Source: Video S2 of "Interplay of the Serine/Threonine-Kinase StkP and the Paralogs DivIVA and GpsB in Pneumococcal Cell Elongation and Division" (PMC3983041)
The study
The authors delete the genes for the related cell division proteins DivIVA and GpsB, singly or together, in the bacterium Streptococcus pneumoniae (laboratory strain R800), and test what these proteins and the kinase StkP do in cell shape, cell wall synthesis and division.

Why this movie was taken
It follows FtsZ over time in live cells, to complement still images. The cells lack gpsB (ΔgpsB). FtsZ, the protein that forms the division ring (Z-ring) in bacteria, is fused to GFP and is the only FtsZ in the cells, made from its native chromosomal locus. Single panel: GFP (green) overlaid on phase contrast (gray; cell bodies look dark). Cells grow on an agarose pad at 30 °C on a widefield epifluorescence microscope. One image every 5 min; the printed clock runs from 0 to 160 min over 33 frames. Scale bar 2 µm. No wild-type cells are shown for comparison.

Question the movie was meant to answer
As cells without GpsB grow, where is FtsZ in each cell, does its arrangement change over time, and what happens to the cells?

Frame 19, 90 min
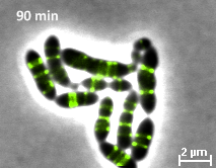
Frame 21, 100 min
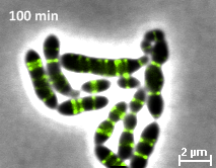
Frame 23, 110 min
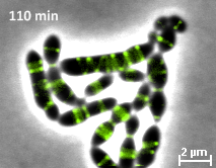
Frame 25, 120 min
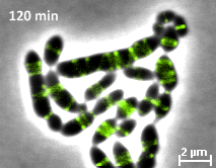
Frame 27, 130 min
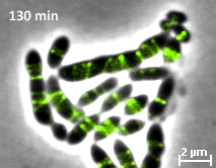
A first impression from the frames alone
When the middle segment lyses, the neighbour behind the closed septum survives and the one behind the still-closing septum probably dies. Seen: this daughter divides at two rings at once. The ring toward the small-cell group is gone at a thin neck by 110 min, and that outer segment builds its own bright FtsZ zone and persists at 130 min and later. The opposite neck still holds a shrinking ring or spot at 110-120 min; by 130 min the middle segment is gone and the outer segment on that side also seems lost. At 150 min the long cell disappears with the compartment beyond its unfinished waist, while the previously pinched-off small cells survive. Inference: asynchronous closure acts as a natural test. Compartments may share fate until the septum seals, so ring disappearance would roughly mark isolation. A weak, unfinished septal wall is an alternative.

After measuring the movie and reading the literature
Bursting bacterium may take its joined neighbour along
When the middle part of one dividing pneumococcus without GpsB burst, the neighbour beyond its already separated neck survived, and the neighbour beyond its still joined neck was probably lost in the same five minutes, a single case.

What cannot be tested comes first. The movie has no cytoplasmic marker, no photobleaching and only one frame per 5 min, so it cannot show whether a neck is sealed or why a neighbour dies. The claim also needs the lower segment to have died, and the tests of that disagree.

One pneumococcus lacking GpsB divides at two rings at once into upper, middle and lower segments. The upper neck loses its FtsZ by 110 min and is a bright gap by 115 min. The lower neck stays grey; its FtsZ nearly vanishes at 115 min and is a spot at 120 and 125 min. The middle segment's FtsZ-GFP rises about fivefold, its flank bulges at 125 min, and it is gone at 130 min. The upper segment lives to the end of the movie. All this is seen.

The lower segment was probably lost too. At 130 min a pale body with its own halo lies where it was, absent from control rows and from the same rows at 120 min, and the ring between two neighbouring cells keeps its angle and strength. Against this, template matching cannot separate the lower segment from those neighbours, and one of them would have to widen from 12.0 to 14.8 pixels and darken in 5 min. Part of that change may be relief from crowding, since another cell's apparent area also rose. I give the loss about 80%.

The counts are small: 1 of 1 neighbour probably lost across the joined neck, 1 of 1 survived across the separated neck. At 150 min the long cell vanishes with the compartment past its waist, but that waist was 0.58 um wide with a strong ring, so it was one cell and adds little. The only other movie has no time course.

Shared cytoplasm is the best reading, but a weak new wall fits as well, and the neck is at the optical limit. The further idea that ring disappearance marks isolation is not supported: in pneumococcus most FtsZ leaves before the wall-building proteins, and the surviving neighbour had already visibly separated.

The paper reports both bursts and marks them in Fig 3C; its Fig 1C shows incomplete septa in a long mutant cell. It does not, in the passages read, discuss neighbours. The nearest other paper opened describes lysis of S. aureus clpX cells splitting before septum completion. What is left as new is one suggestive event, expected from ordinary cell biology, and of low interest until many bursts are scored with a cytoplasmic marker at finer time steps.

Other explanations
1. Neck sealed, but the new septal wall was weak and tore. About 22%. For: narrow neck; S. aureus clpX cells lyse when splitting precedes septum completion. Against: nothing specific; the movie cannot separate it from shared cytoplasm.
2. Lower segment not lost; one of the two cells at 130 min is the lower segment. About 20%. For: template scores, cell widths and areas. Against: pale body with its own halo at its site, and ring angle and signal kept between the pair cells. The pale body could instead be debris of the middle segment.
3. Independent or common-cause death of sick siblings in the same interval. About 6%. For: viability of the mutant is reported as decreased to 60%. Against: same 5-min interval; no bulge seen on the lower segment.
4. Factors released by the burst. About 1%. Against: touching cells survived.
5. Display or focus artefact for the whole event. About 1%. Against: the loss is local and ghosts persist for several frames.

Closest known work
PMC3983041 (passages and figures opened): same movie, same bursts, incomplete septa in the mutant; no fate of neighbouring segments.
PMC6760813 (passages opened), the nearest other paper: S. aureus clpX cells split before the septum is complete, with undivided cytoplasm, and lyse. Same: unfinished septum and lysis. Differs: species, and the break is at the septum. Passages read do not compare sealed and unsealed siblings.
PMC6386697 (passages opened): most FtsZ leaves the pneumococcal septum before wall-synthesis proteins; no lysis.
PMC6168285 and PMC8809332: abstracts only.
Left as new: one suggestive event in which neighbour fate follows neck state. Nine searches, on titles and abstracts, found no such scoring.

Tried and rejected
Withdrawn on re-check: the claim that a cell tethered by a thin thread to the lower segment survived. The thread reads 187-248 on a scale where halo is 255, too light to prove a tether. Withdrawn: a rigid 10-px slide of the pair as proof of identity, since template matching did not confirm it. Withdrawn: the estimate of chance coincidence from about 25 compartments; watershed gives 32-34 at 115-130 min and splits cells inconsistently. Rejected as uninformative: total dark area, which missed a certain lysis. Rejected: half-depth widths of touching cells (21-26 px, merged bodies). A wide neck window included an adjacent cell and was replaced. No further clear lysis seen in the lower field at 125-160 min. GFP contrast across the neck cannot test sealing, because FtsZ polymerises and the overlay is clipped.

